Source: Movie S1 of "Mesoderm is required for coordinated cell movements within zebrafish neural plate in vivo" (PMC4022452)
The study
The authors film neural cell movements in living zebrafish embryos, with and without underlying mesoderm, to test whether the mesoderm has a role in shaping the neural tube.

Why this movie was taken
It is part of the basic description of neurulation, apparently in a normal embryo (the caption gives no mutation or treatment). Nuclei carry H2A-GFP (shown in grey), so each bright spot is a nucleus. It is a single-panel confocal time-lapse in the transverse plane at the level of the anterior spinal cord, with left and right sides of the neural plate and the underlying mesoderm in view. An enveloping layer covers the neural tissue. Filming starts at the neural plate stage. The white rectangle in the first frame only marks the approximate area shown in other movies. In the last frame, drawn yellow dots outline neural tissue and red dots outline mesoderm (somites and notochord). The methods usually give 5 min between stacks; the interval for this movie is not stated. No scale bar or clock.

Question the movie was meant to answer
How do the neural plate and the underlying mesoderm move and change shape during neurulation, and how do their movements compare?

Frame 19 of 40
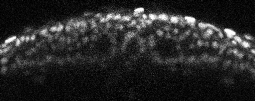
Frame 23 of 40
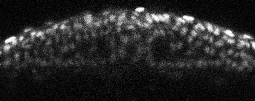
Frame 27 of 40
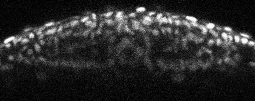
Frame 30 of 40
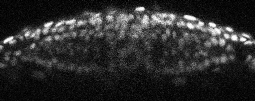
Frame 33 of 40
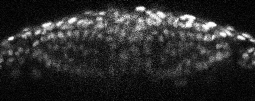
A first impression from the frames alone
Probable yolk syncytial nuclei reverse from slight inward to outward movement while the mesoderm above still narrows. Seen: the nucleus under one block creeps toward the midline until about frames 25-26, then drifts outward to about frames 35-37. The one under the other block is traceable from about frame 23 and shifts outward by a few nuclear widths by frame 40. The mesoderm's outer faces move medially over the same period. From other work, yolk syncytial nuclei converge with overlying tissue during gastrulation. Inference: the yolk surface layer uncouples from the mesoderm here, or is pushed sideways as tissue sinks into the yolk. The turn falls close to the time the mesoderm's outer edge brakes. The summary noted the late outward shift, but not the reversal or a yolk-flow explanation.

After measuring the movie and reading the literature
Probable yolk nuclei turn outward beneath narrowing somites
In one normal zebrafish embryo, two well-tracked large nuclei that probably belong to the yolk surface layer, one on each side, drift outward from about 12.5 hours, after an inward phase that is clear on one side only, while the muscle-forming tissue just above them slows or keeps moving inward.

The limits come first: one embryo, two good tracks, no yolk label, and no full repeat in three other movies.

Beneath the paraxial mesoderm lie a few large, dim, isolated nuclei. I tracked four. Three of four move outward late in the movie; the fourth becomes too dim to follow. The right-hand nucleus, which the first reader traced only from frame 23, reverses clearly: about 9 px inward to frame 24, then about 11 px outward. The left one moves about 8 px outward from frame 27, but its earlier inward creep is marginal and a stepwise bootstrap does not separate it from standing still. The far-left nucleus turns near frame 32.

This is not drift or tilt: an enveloping-layer nucleus and the somite clefts stay put, and distance along the curved underside grows as well.

The nuclei are about twice as wide as mesodermal nuclei and lie clear of the mesoderm row. Similar ones occur in MZoep, where endoderm should be nearly absent. Yolk syncytial identity is therefore likely (about 85%) but inferred. Endoderm on the yolk is reported to converge at this stage (PMC5450312), the opposite direction.

The claim that needed a test was uncoupling. I measured flow in the deepest mesoderm directly above each nucleus under six window settings. After the turn both nuclei slip outward relative to it, by about 1.7 px per frame on the left and 1.2 on the right, with intervals above zero in every setting. Before the turn the right nucleus moves with the mesoderm, whereas the left one already lags. So uncoupling at the turn describes the right side only. Against the reading, right slip vanishes at frames 28-32, the right mesoderm itself drifts outward at the end, and a more medial left window flows outward at frames 26-32. Part of the motion may thus be shared with medial tissue.

What drives it is untested. The turn coincides with the mesoderm slowing and its underside becoming belly-shaped, which fits sideways displacement of the yolk layer, but no yolk flow is visible. Motion along the body axis through a fixed section remains a rival.

In other movies, S2 ends too early; in S4 wild-type hindbrain one of three deep tracks moves outward overall; MZoep S3 shows inward motion in a short window.

The source paper does not report this: its text and Figures 6-8 follow neural plate, mesoderm and enveloping layer, and Figure 6A is black below the mesoderm. D'Amico & Cooper 2001, cited in PMC2198918, could not be opened and might cover it. The outward slip is real in the pixels; generality and mechanism are open.

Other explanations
1) Shared motion with medial mesoderm. For: outward mesoderm flow on the right at f36-39 and in the medial left window at f26-32. Against: post-turn slip stays above zero on both sides. Contributes on the right; about 15% as the main cause.
2) Motion along the body axis through a fixed section, or different nuclei entering. For: stacks 5-8 um apart; far-right nucleus fades. Against: continuous steps; turns on the two sides about 3 frames apart. 15%.
3) Endoderm cells rather than YSL. For: endoderm lies on the yolk here (PMC5450312). Against: size, depth gap, and endoderm is reported to move to the midline at this stage. 12%.
4) Drift, roll or tilt artefact. Against: stationary EVL, steady clefts, growing arc length. Under 5%.
5) No true inward phase on the left, only standing still and then outward. Not excluded; it affects the word 'reverse', not the outward slip.
Rivals can overlap, so these do not sum to 100%.

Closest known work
Nearest opened: PMC5450312, endoderm on the yolk moving to the midline until about 14.5 hpf, thought to be directed by mesoderm; same place and stage, different layer, opposite direction. What is left as new: outward slip of probable YSL nuclei under paraxial mesoderm at keel onset. Others opened: PMC4022452 (source; no YSL). PMC2198918: enlarged YSL nuclei at 16 hpf, no tracks; cites D'Amico & Cooper 2001 for YSL domains based on nuclear migration. PMC7058935: yolk syncytial nuclei distribution in gastrulation. PMC9868421: Xenopus somitic mesoderm narrows and deepens; no yolk layer. PMC3073981: no match for YSL nuclei. Not opened (not found in searches): D'Amico & Cooper 2001; Carvalho et al. 2009 (recalled from memory, YSL nuclear convergence in gastrulation). Either might already describe later outward motion.

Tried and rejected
Stage drift. Tilt projection. Uncoupling starting at the turn on both sides: rejected on the left, which slips earlier. A claim that left mesoderm flows inward in every interval: withdrawn, f28-32 is uncertain; pooled f26-39 is inward. Flow method recovered 1.99 px from a synthetic 2 px shift. Threshold edge and left outer-gap minimum were unreliable; replaced by a ridge trace. S3 midline tracker locked onto the drawn arrow, discarded. Ten literature searches gave no YSL nuclear tracks during neurulation.

